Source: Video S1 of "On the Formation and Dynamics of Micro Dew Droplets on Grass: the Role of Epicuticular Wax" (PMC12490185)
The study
The authors cool pieces of wheatgrass leaf (young Triticum aestivum) below the dew point and film water condensing on them, comparing leaf sides (adaxial, abaxial) and regions (apex, centre, base) to ask how the epicuticular wax affects dew.

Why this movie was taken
It is the top-view record for one region, the base of the abaxial side of a fresh 7-day-old leaf. The leaf piece lies flat on a cover slip on a Peltier cooler held about 8 °C below the dew point, in room air at about 24 °C and 60% relative humidity. It is a single-panel colour movie, taken by bright-field reflected-light microscopy with a 20X objective; no stain or fluorescent marker is used. Brightness is reflected light, and water-air interfaces can reflect strongly. Recording starts when the leaf is exposed to the cooling. One frame every 5 s, 73 frames; the printed clock (min:s) runs from 00:00 to 06:00. The field is 165 µm wide (about 0.55 µm per pixel).

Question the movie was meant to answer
Does water appear on this leaf surface during cooling and, if so, in what form, where, and how does it change with time?

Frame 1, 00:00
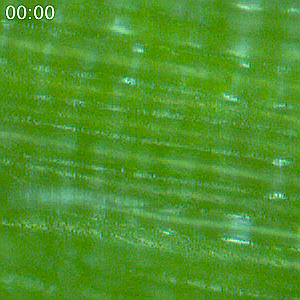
The wheat leaf meets the air through an epidermis of long cells in parallel files, interrupted by stomata and sealed by a cuticle. That cuticle carries epicuticular wax, which on young wheat is known from other work to form mostly fine, alcohol-rich platelets. These trap air, make the blade strongly water-repellent and limit water loss; the platelets themselves are too small to resolve here. The leaf base is its youngest part, because grass blades grow from a basal meristem, so its wax may differ from that nearer the tip.

Cooling below the dew point makes vapour condense on the surface. The experiment asks whether the wax keeps that water as separate, rounded droplets or lets it spread into films, and whether particular sites, such as grooves between cells, start it.

At 00:00 the leaf appears essentially dry. The cell files run lengthwise as gently slanting bands, over light returned from the chlorophyll-rich mesophyll below. Glints lie in broken rows along these files, as expected if curved cell walls and wax reflect the lamp. A few paired or short bright patches could be stomata or cell ends, but none is clear enough to identify. No rounded droplet population is evident, though submicron condensate would escape detection.

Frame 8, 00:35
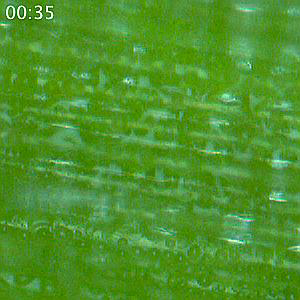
Water is now condensing on the cuticle, and within 35 s it has gone from fine condensate to coarser, merging bodies. A fine grain spreads over the cell files by about 00:10, consistent with many micrometre-scale droplets nucleating at once. By 00:20–00:25 it has coarsened into beads and patches, probably as droplets grow from vapour and fuse with neighbours.

Small rounded outlines, up to roughly 5 µm across, line one cell file near the lower edge. Elsewhere the shapes are irregular, some running along the files and others reaching across them, so the water is not settling only as neat spheres. Contact lines are probably pinned by cell relief and wax. Several broken glints have become smooth streaks, as expected if menisci now bridge the rough wax.

The pale, concave-edged patches are ambiguous: they may be flattened water, or still-dry wax left between rounded, darker droplets. Early condensation is widespread, so grooves are not clearly its only starting sites.

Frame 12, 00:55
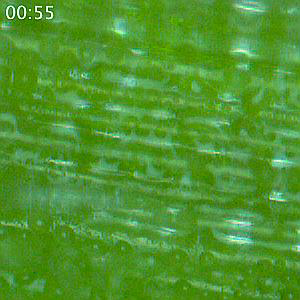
Condensed water keeps coarsening, now mainly by local mergers and reshaping rather than fresh droplets everywhere. In the upper cell files, a dark-rimmed, rounded body with a pale centre, about 13–18 µm wide, sits beside speckled wax or fine droplets at 00:40–00:50. By 00:55 one body stretched along the file, with a long pale highlight, has replaced both, an abrupt change that fits coalescence better than slow vapour growth. The lower file does the same at smaller scale: its crowd of small beads gives way to fewer, clearer round droplets with central glints, roughly 8–9 µm wide by 00:55.

Other boundaries hardly move: mid-field, a row of rounded dark bodies separated by pale necks lasts the whole interval, suggesting contact lines pinned by wax or cell relief. These concave pale edges fit dry wax left between rounded droplets, but a pinned film cannot be excluded.

Broad, smooth glints strengthen along several files, consistent with larger menisci elongating with the cell relief. Speckled rows remain between them, so the surface does not yet look covered by one continuous film.

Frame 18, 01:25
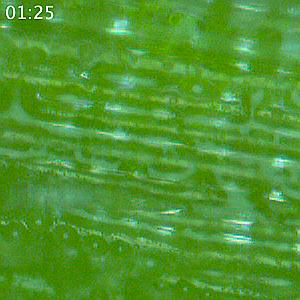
Surface tension is reshaping the condensed water faster than new vapour can add to it, and the liquid bodies now reach across neighbouring cell files. The clearest event comes between 01:20 and 01:25: a smooth, pale patch with inward-curving sides abruptly spans several files in the lower part of the leaf, where a darker body lay before. A similar patch appears near the leaf's left side in the same step. Such jumps fit merging menisci. They could be films drawn across the cell relief, which would explain why file texture fades there, or surface uncovered as droplets fuse and pull in.

Many glints along the files hold their places meanwhile, so cell relief probably still anchors the menisci.

The round droplets on the lower file grow more quietly. Their central glints, which fit reflection from domed tops, barely move while the droplets widen from roughly 8–9 to 11–12 µm, as expected of growth by vapour uptake. Beads and flatter water may thus coexist, perhaps because wax or relief differs locally.

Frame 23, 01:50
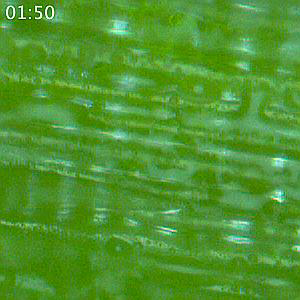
Coalescence is turning the condensed water into broader bodies that cross cell files, in sudden steps rather than by steady growth. By 01:30 the patch near the leaf's left side changes from a concave wedge to a broad, smooth highlight with a dark flank, probably the reflection from a larger water body. By 01:35 most of the beads on the lower file vanish together, leaving smoother surface, a speckled border and one obvious round body with a central glint. They probably merged into a shared, flatter body.

After a quiet step, a second jump by 01:45 reshapes the lower-left region: a diffuse pale area becomes three evenly spaced bands across the files, about 19 µm apart. Their regular spacing matches that of glints along the files, so they are probably cell relief seen through, or draped by, newly smoothed water rather than separate water bodies. Nearby files also lose their beaded necks, which favours spreading films over freshly exposed wax.

Speckled rows still bound the smooth areas along the files, probably wax or fine droplets on cell relief that pins contact lines. Spreading thus remains patchy.

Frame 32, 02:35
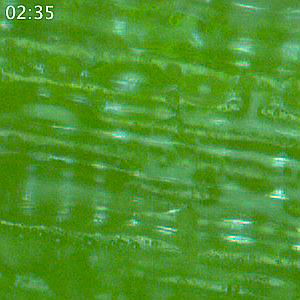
Water on the leaf base keeps spreading by a stick-and-release advance: contact lines hold for tens of seconds, then give way in one step. The speckled border above the lower-left water body holds until 02:10 but is gone by 02:20. Smooth water, with the three bands still in place, now crosses its former position, and a speckled row farther up becomes the boundary. This supports a single meniscus growing by joining water on the next file, over relief that stays put. Cell relief and wax probably pin its edge only until enough water accumulates, so that pinning is temporary.

Merging also continues at smaller scale. The round body on the lower file enlarges by 02:05 and is lost by 02:10, probably into adjoining water. In an upper file, a rounded body roughly 18 µm wide, with a central glint, replaces speckle by 02:20 and persists. Beads and broader menisci therefore still coexist.

The left pale patch contracts to an oval within smooth, darker surroundings, as expected of a highlight on a larger water body.

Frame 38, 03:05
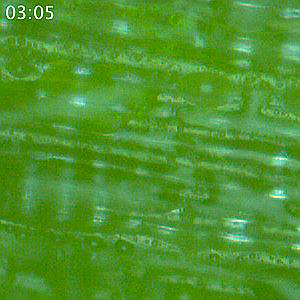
Two water bodies that had grown on separate cell files have now fused, and again it came in steps. The rounded body in the upper file holds until 02:40. By 02:45 it has crossed the border below it, becoming roughly 30–35 µm across with a curved central highlight, probably by absorbing water on the next file. At 02:55 the left-hand body reshapes, and a rounded rim about 25 µm wide appears at the leaf's left side. By 03:00 the intervening speckled border has gone and one broad, diffuse highlight spans both former bodies, as expected for a flatter, shared meniscus. It barely changes by 03:05.

The lower water body with the three bands spreads too, but along the files: by 02:45 two rows ahead of it have been shortened by about 12 µm, and a diffuse highlight lies across the files behind them. It then stalls.

Speckled rows still bound this water, so wax or cell relief probably continues to pin its edges. Round bodies with central glints grow on the lower speckled row to roughly 10 µm, suggesting that the remaining borders still carry growing droplets.

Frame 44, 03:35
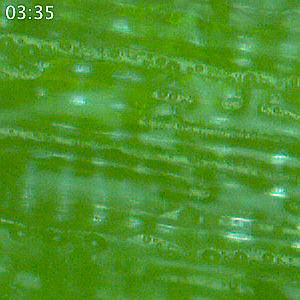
Condensed water keeps joining across cell files, now enclosing small remnants of the speckled borders. By 03:10 the dark, domed body in the right-hand upper files, about 25–30 µm wide with a small central glint, has gone. A diffuse highlight across it and the file below marks a broader, flatter meniscus that holds to 03:35. A round speckled island about 10 µm wide remains inside this water, probably pinned dry wax carrying fine droplets. It lies where the dry leaf already gave a bright glint, so it probably caps a crest of the relief. A stoma is unlikely, since wheat guard cells average about 46 µm long on flag leaves (PMC4932692). A mid-field speckled remnant also shrinks, as expected if water closes over it.

The lower border shows a local cycle: its beads reach roughly 12 µm, and the largest vanishes by 03:35 while its neighbours to the left persist. It probably merged with water on one or both sides, leaving smoother surface in its place. Along the upper border, round outlines up to about 7 µm become clearer, consistent with droplets growing by vapour uptake and small mergers. The three bands and the water over them still hold.

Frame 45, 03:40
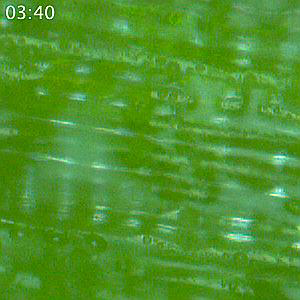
The two largest water bodies on the left side of the leaf have now fused. The speckled border between them, continuous at 03:35, is gone by 03:40 along roughly 60 µm of the cell file, leaving short remnants at either end. The upper body's diffuse highlight has disappeared from its old place, and a new one lies across the former border, reaching down to the bands. That is expected if surface tension levelled two domes into one shared, flatter surface within 5 s, far too fast for vapour uptake alone.

The three bands keep their places although the surface above them has been reshaped, so they probably belong to the leaf's relief rather than to one meniscus. Glints along the flanking files sharpen into narrow lines while staying nearly in place. They probably come from cell crests seen through, or draped by, the flatter water, so the epidermal relief still shapes the film.

The upper border still holds, and the dark round bodies on the lower border, the largest about 12 µm wide with a central glint, survive the merger, so spreading remains incomplete.

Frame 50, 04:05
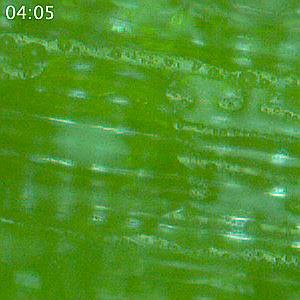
The fused water body is now spreading along the cell files as well as across them, then stalling. Its leading edge advances roughly 15 µm along the leaf axis, mostly by 03:50, and the rows of speckle and glints ahead of it give way to smooth, dark water. It then holds to 04:05 against blunt speckled ends, so wax or relief probably pins it again. The broad highlight shrinks by 03:45 to an oval between two cell-crest lines, as expected if the meniscus reshaped as it spread.

The left part of the lower border also fails: the roughly 12 µm body there is gone by 03:45 and only faint speckle remains, probably because water joined across it.

The upper border still holds. Droplets on it grow to about 10 µm by 04:00; by 04:05 most of the largest have vanished, leaving a continuous, finely beaded strip. At its left end a dome about 13 µm wide, clear from 03:45, still sits among smaller bodies inside a speckled rim. Merging droplets may re-expose wax where new condensate can start.

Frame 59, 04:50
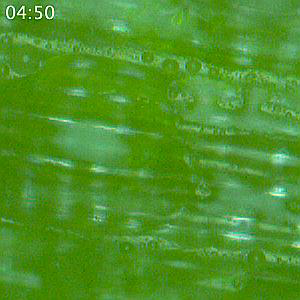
Growth has returned to the surviving borders, while the fused water body barely moves: its broad highlight and the narrow cell-crest glints hold throughout, so its surface is near a stable shape and its edge mostly pinned. On the upper border, the fine beads left after the last mergers coarsen into separate round bodies, several about 8–10 µm wide by 04:50. This supports repeated droplet growth and merging there. At the border's left end, a dome and its smaller neighbours give way by 04:15 to one body about 25 µm wide. Its central glint then sharpens, as expected of a dome.

Water also closes in on remnants. One speckled row ahead of the large body loses roughly 10 µm from its blunt end, mainly by 04:30, and a speckled island nearby shrinks to about 8 µm. These were probably pinned wax patches whose droplets fused.

The lower border thins toward the left, while a domed body about 10 µm wide emerges farther right by 04:40. Just above it, broken glints join into a continuous streak by 04:50, suggesting another local merger.

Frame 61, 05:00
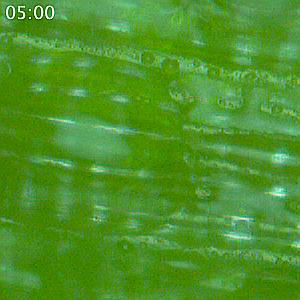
The large water body has absorbed its last big neighbour on the upper left, while border droplets drain away and leave wax-like speckle behind. The roughly 25 µm dome at the left end of the upper border, stable at 04:50, is gone by 04:55, together with its rim and most of the speckle beneath it. Smooth water replaces it, and two new glints extend the existing rows, as expected of one shared, gently curved meniscus draped over the cell files. The border above holds, so pinning there outlasts the merger.

By 05:00 the front along the leaf axis has crept about 4 µm further, shortening a blunt speckled row as a narrow crest glint lengthens behind it.

The roughly 10 µm dome on the lower border persists to 04:55, then vanishes by 05:00, and pale speckle fills its site. A round body on the upper border also gives way to bright speckle. This supports the idea that mergers pull water off the borders, re-exposing wax, rather than always flooding them.

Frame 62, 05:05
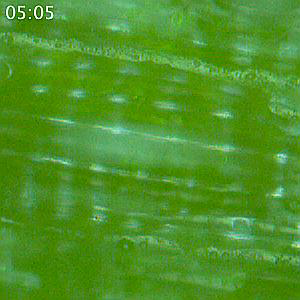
The large water body has taken over the cell files ahead of it in the biggest single step since 03:40. After creeping only about 4 µm by 05:00, its front jumps roughly 45–50 µm along the leaf axis within 5 s. The blunt speckled rows that had pinned it vanish together, as do two speckled islands between them. This is far too fast for vapour uptake, so the body probably fused with separate water already lying between those rows, whose own diffuse highlights also disappear. The narrow crest glints and the broad central highlight now run on into the new area, as expected of one shared meniscus still shaped by the epidermal relief.

The upper border holds, but its round droplets are gone, leaving a continuous, finely speckled strip; they probably drained into the merging water. Mergers thus flood isolated wax remnants while stripping droplets from the main border. Speckle persists near the right edge and on the lower border, so coverage is still incomplete.

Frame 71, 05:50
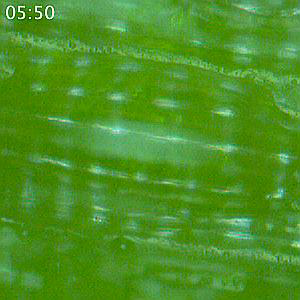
Both surviving speckled borders have run another condensation cycle, while the large water body stays almost still, its central highlight and crest glints unchanged after the jump at 05:05. Droplets regrow on the lower border, reaching roughly 7–8 µm with central glints by 05:35–05:40. By 05:45 most have gone, leaving a thinner, finely speckled strip. The upper border also coarsens from fine grain into rounded beads by 05:40, then appears finer, narrower and more broken by 05:50. Droplets probably drain sideways into the adjoining water, which re-exposes wax for new condensate but also lets the menisci encroach, so the cycle is not fully reversible.

Just below the left part of the lower border, a dome persists and widens without a jump from roughly 9 to 12 µm, as expected of vapour uptake alone. Above the upper border, sharper streaks appear along the cell files at 05:15, probably where other water has merged. Near the right edge, the speckled oval gives way to a pale area with a curved, speckled rim, so some contact lines still shift while others remain pinned.

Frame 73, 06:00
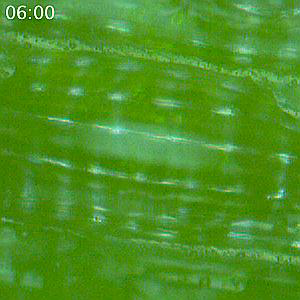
The leaf base ends the record under broad, nearly stationary water, with only small mergers still under way at the remaining borders. The roughly 12 µm dome below the left part of the lower border is gone by 05:55, and the kinked speckled strip beside it becomes straighter and thinner. This fits absorption into the adjoining water. Farther along that border, a short glint lengthens by 05:55 and takes in the place of a small separate spot, then holds, probably a local meniscus joining its neighbour.

The large body's highlight and crest glints do not move, and the finely speckled upper border still holds, so wax or cell relief probably still pins the edges there.

Over six minutes, this abaxial base went from fine condensate to wide, film-like menisci spreading by abrupt coalescence. Whether wax differences explain this needs comparison with the other regions.

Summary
Wheat's waxy epidermis probably sets where condensed water sits, while surface tension rearranges it. At 00:00 the leaf base looks dry, with glints along parallel cell files. Fine condensate appears by about 00:10 and coarsens into beads and irregular patches by 00:35, probably by vapour uptake and fusion. From about 01:25, menisci cross cell files in abrupt steps. Their edges hold for tens of seconds and then give way, as expected if wax or cell relief pins contact lines temporarily. Large bodies fuse at 03:00 and 03:40, and at 05:05 the main front jumps roughly 45–50 µm within 5 s, too fast for vapour uptake alone. Speckled borders along the files, probably dry wax carrying droplets, repeatedly grow beads that then vanish into neighbouring water. By 06:00 broad, nearly stationary, film-like water fills much of the surface, and two thinned borders remain. Cell-crest glints keep their alignment throughout, so the epidermal relief still shapes the water.

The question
The movie answers this partly. Water appears within seconds of cooling, first as widespread fine condensate (about 00:10), then as beads and irregular patches (00:35), and finally as broad, film-like menisci (01:50, 03:35, 06:00). Its boundaries mostly follow the cell files, and it grows by sudden coalescence (03:40, 05:05), so this patch floods. Small droplets persist mainly on the speckled borders (03:35, 05:00). Early condensation is too fine and widespread to show preferred starting sites. Top-view reflection gives no film thickness or contact angle, and some pale areas could be highlights or exposed wax. In the study's companion recordings, at the same cooling, the adaxial and abaxial apex instead keep many separate round droplets. The role of wax is not tested here; that needs dewaxed leaves and wax measured in each region.

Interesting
1. The upper speckled border follows one strip of cell files and resists flooding from about 03:00 to 06:00. Those cells may carry denser wax or form a ridge, perhaps over a vein. Its persistence is clear; the cause is a guess. Cryo-SEM and surface profiling of the same strip would test it.

2. The borders repeatedly grow beads of up to about 12 µm and then return to fine speckle (03:35–04:05, 05:35–05:50). Draining droplets may re-expose wax while the borders slowly narrow, so wetting could also alter the wax. The cycle is fairly certain; damage to the wax is speculative. Repeated cooling and drying with wax imaging before and after would test it.

3. Flooding may not be a fixed trait of the abaxial base. Another clip of this region, at the same cooling, keeps many separate round or oval droplets, whereas here films join across files from 01:50. Wheat's lower leaf side is known to hold on to drops, with a contact angle hysteresis of about 23–25° (PMC9490070), so small local differences in wax or relief might decide whether drops stay apart. The contrast between the clips is clear; the cause is a guess. Imaging several base patches, then mapping wax on the same spots, would test it.

